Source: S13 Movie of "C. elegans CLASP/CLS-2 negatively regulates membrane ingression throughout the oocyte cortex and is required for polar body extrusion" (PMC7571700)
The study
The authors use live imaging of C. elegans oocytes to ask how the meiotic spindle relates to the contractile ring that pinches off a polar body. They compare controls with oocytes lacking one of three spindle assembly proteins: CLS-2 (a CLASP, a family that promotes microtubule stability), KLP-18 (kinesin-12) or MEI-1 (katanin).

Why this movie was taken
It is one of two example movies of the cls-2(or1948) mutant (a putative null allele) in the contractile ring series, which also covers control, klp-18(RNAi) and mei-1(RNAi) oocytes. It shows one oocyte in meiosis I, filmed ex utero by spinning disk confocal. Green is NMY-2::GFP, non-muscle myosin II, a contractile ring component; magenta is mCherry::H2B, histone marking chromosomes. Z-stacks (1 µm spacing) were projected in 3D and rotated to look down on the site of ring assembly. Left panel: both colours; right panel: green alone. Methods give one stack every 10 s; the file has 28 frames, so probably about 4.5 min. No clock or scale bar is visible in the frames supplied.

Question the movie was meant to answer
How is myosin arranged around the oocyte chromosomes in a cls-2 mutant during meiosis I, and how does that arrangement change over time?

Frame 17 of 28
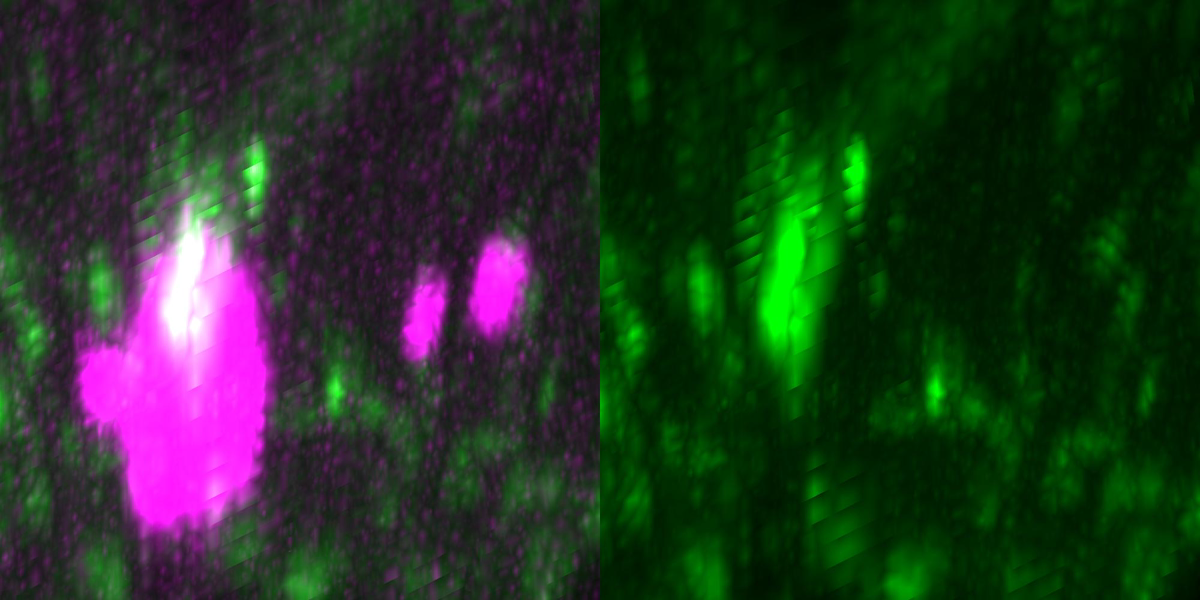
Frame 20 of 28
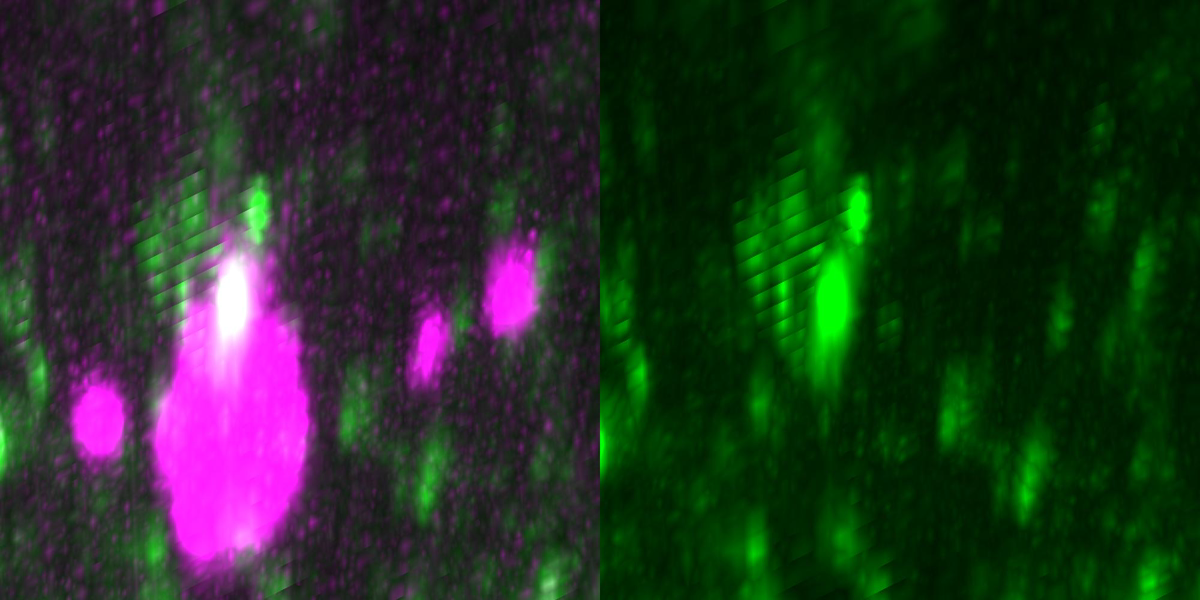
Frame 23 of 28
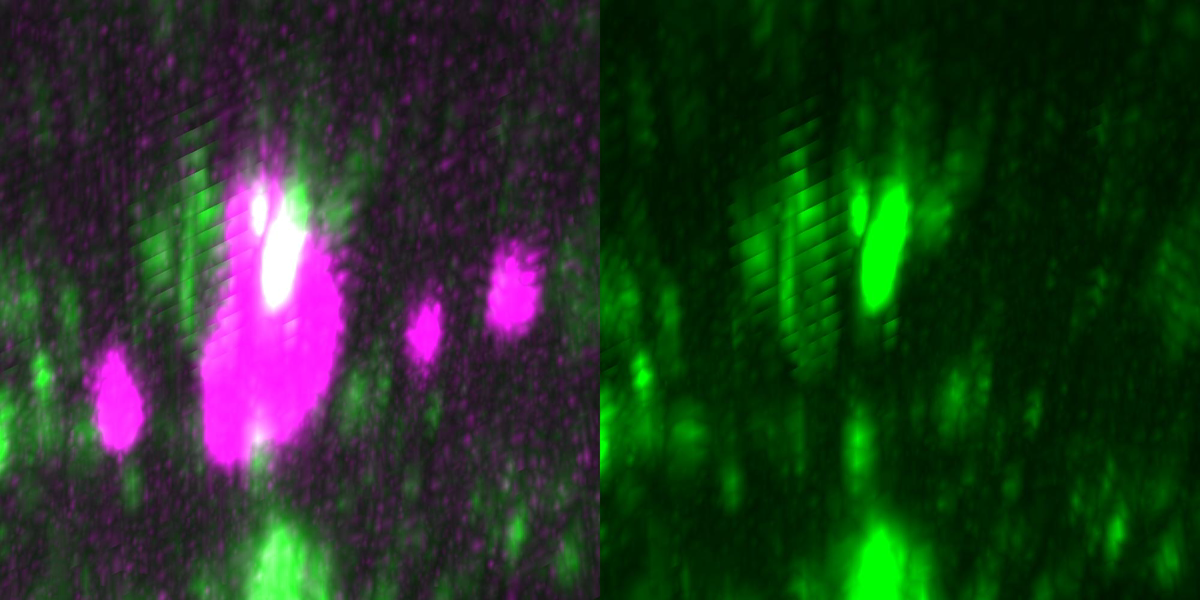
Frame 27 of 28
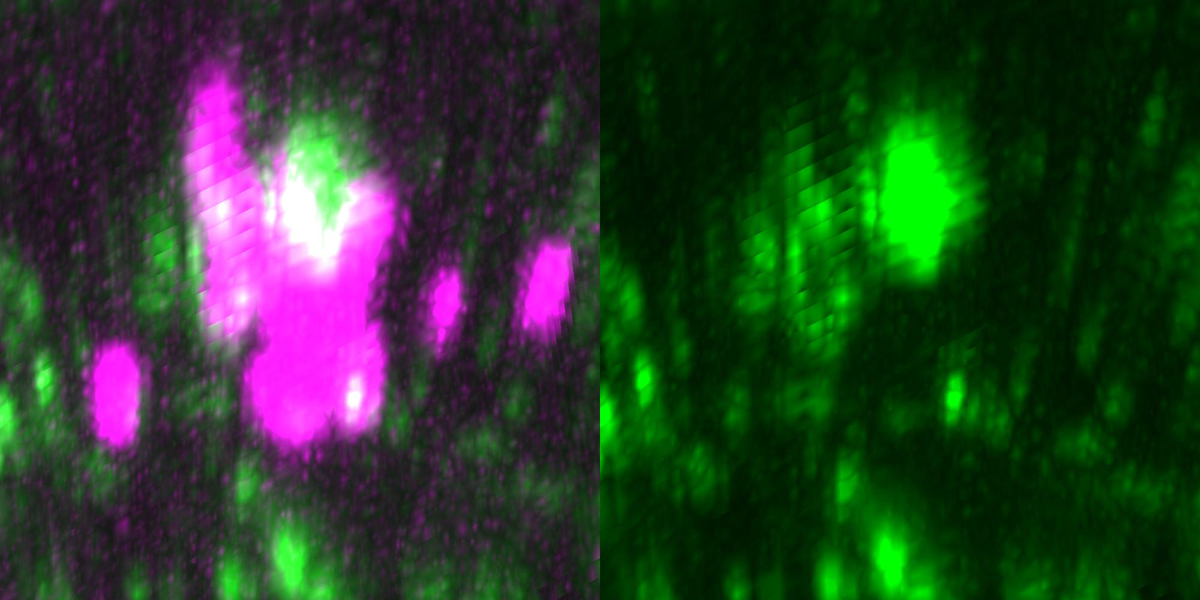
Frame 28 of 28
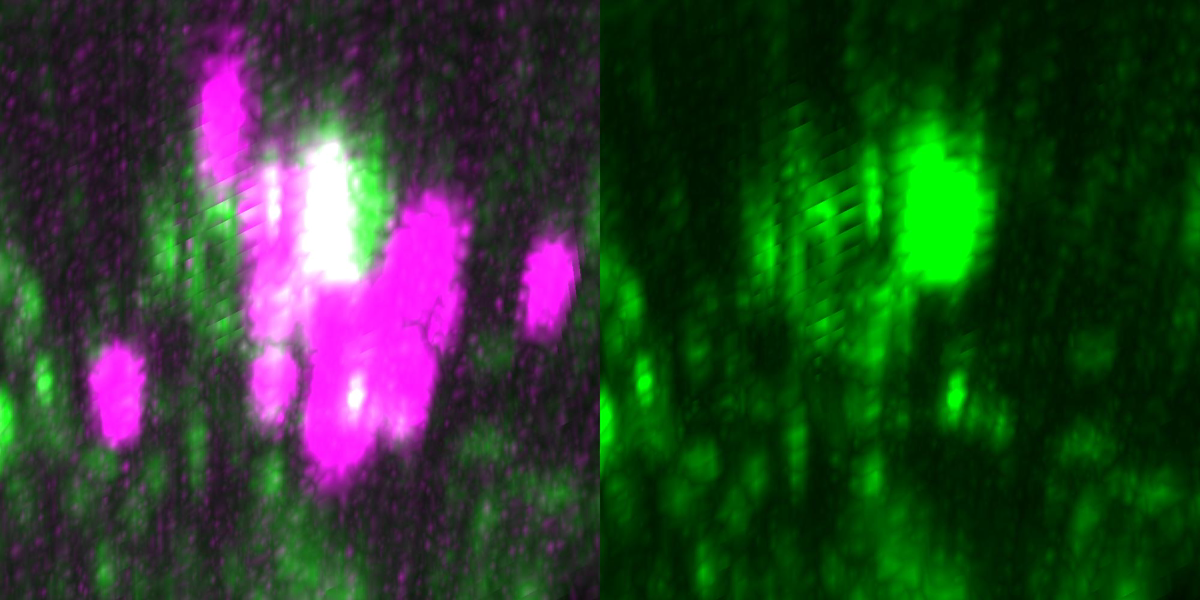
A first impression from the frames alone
The streaked myosin patch and the bright focus may be two unequal walls of an opening through which chromatin pushes. Seen: from frames 18-19 a broad, weak NMY-2 patch persists beside the bright focus. From about frame 22 the chromatin tip enters the gap between them, and by frames 24-25 a long lobe extends beyond both. The notes conclude that no open ring appears, but regular streaks suggest signal stretched between z planes, so this patch could be a steep surface such as a furrow wall. Inference: a lopsided, tilted ring or deep furrow, strong on one side and weak on the other, could be letting chromatin through or squeezing it through. That would be an off-axis attempt at extrusion rather than simple ring collapse.

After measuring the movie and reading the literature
Streaked myosin patch is probably not a wall
In one worm egg lacking CLASP, a faint striped myosin patch sits beside a bright myosin spot, but it stays put while the spot moves away and the gap between them widens, so the film does not show chromosomes being squeezed through a lopsided closing opening.

In C. elegans meiosis I a myosin ring normally closes around the departing chromosomes. The reader suggested that in this cls-2 oocyte a faint striped myosin patch and a bright focus are unequal walls of an opening through which chromatin pushes. The tests that would settle this, original slices and a membrane marker, cannot be run on this file. What follows concerns one oocyte.

The patch, focus and late chromatin lobe are real, and chromatin does occupy the gap in frames 21-24. Three measurements count against two closing walls. The patch barely moves: its two columns go from x 154 and 184 to 168 and 197 between frames 19 and 28, while the focus moves from x 207-237 to 303-379. The gap widens, from 2 px in frame 20 to 88 px in frame 28. In frames 24-26 the lobe also overlaps 49-65% of the patch, so in projection it lies over or under it. The patch site was already striped in frames 9-13.

Some measurements go the other way. The strongest stripes drift toward the focus, and myosin around a dark point reaches 81-89% of directions in frames 27-28. Real rings give 97-100% in both controls, but ringless S14 reaches 92%, so the late rise is not diagnostic.

The stripes have a fixed 17 px period. Stacks were 1 um apart and rotated in Imaris, and similar stripes occur in control S11 and in rows of S7 and S8 Figs. They permit a steep surface but do not identify one.

The arrangement does not repeat in the one other cls-2 myosin movie (0 of 1), and neither of two cls-2 membrane movies shows an obvious channel around a lobe.

The source paper prints this oocyte in Fig 4B, patch included. It reports partial rings in 7 of 11 cls-2 oocytes, often collapsing to foci, and furrows that appear to push chromosomes apart. It also shows failed two-furrow attempts and an unequal two-sided structure, which keeps the reader's idea plausible in general. The last frame is time zero, when chromosomes visibly move apart; the largest chromatin object doubles in area just before.

The best reading (about 75%, inferred) is a collapsed ring and then spreading chromosomes, perhaps wedged by the focus, beside near-static residual or cortical myosin. A lopsided opening remains possible at about 10-12%.

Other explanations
1) Focus (furrow tip) pushes the chromatin apart; about 35%, counted inside the 75%. For: focus sits in a notch between lobe and main mass in f24-28; source reports furrows that appeared to push chromosomes apart (text; S4 Fig rows 4 and 6; S8 Fig row). Against: no membrane marker here; spreading is expected at this time anyway.
2) Lopsided, tilted ring or deep furrow with chromatin going through it, as proposed; about 12%. For: chromatin in the gap in f21-24; hatching permits a steep surface; coverage 0.81-0.89 in f27-28; two-sided, unequal furrows that fail do occur in cls-2 (S3 Fig, six rows 'Two furrows w/ early failure'; Fig 5B). Against: patch does not follow the focus and the gap widens rather than closes; lobe then overlaps the patch; coverage is 0.64-0.75 in f20-26, against 0.97-1.00 in real rings (S11 f14-17, S12 f7-12), and ringless S14 reaches 0.92, so 0.89 is not diagnostic.
3) Patch at a different depth, overlap only in projection; about 40%, compatible with the best reading. For: near stationarity. Against: depth not measurable.
4) Pure rendering artefact without myosin; about 5%. Against: a green envelope persists over 10 frames above background.

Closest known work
PMC7571700 (source, opened): nearest. Same oocyte in Fig 4B; already reports partial rings collapsing to foci, failed two-furrow attempts and furrows apparently pushing chromosomes apart. Left as new: only the observation that the streaked patch stays static while the focus moves away, in one oocyte, which has little biological weight.
PMC10569601 (opened, passages only): follow-up on cls-2, excess cortical ingression and polar body failure in about two thirds of cls-2 oocytes; passages read do not describe lopsided openings.
PMC12013513 (not opened; abstract): unilateral furrowing in the C. elegans zygote; mitosis, not polar body extrusion.
PMC5499208 (not opened; abstract): projections of 3D stacks can mislead; general support only.

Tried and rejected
Windowed FFT search was dominated by low frequencies and discarded. Template matching of the patch jumped onto the focus in f25-27. The left-half centroid is constrained by its box, so it is replaced by unconstrained peak tracking, which agrees on near-stationarity. My earlier wording that chromatin is near the gap for only two frames was too strong; a check shows about four (f21-24). The ring-coverage test finds real rings in S11 and S12 but reaches 0.92 in ringless S14, so intermediate values are not interpretable. Hatch-locking values for S11 f18-26, S12 and S14 (0.20-0.31) are at chance: hatching is not universal and depends on view. Phase-locking cannot tell a steep wall from any other static signal sampled by the same slices. Whole-frame shifts at f8-9 and f18-19 mean motion was judged within f19-28. In a check the chromatin shares for f17-19 overlap because the focus extends left of x=215, so they are not used.

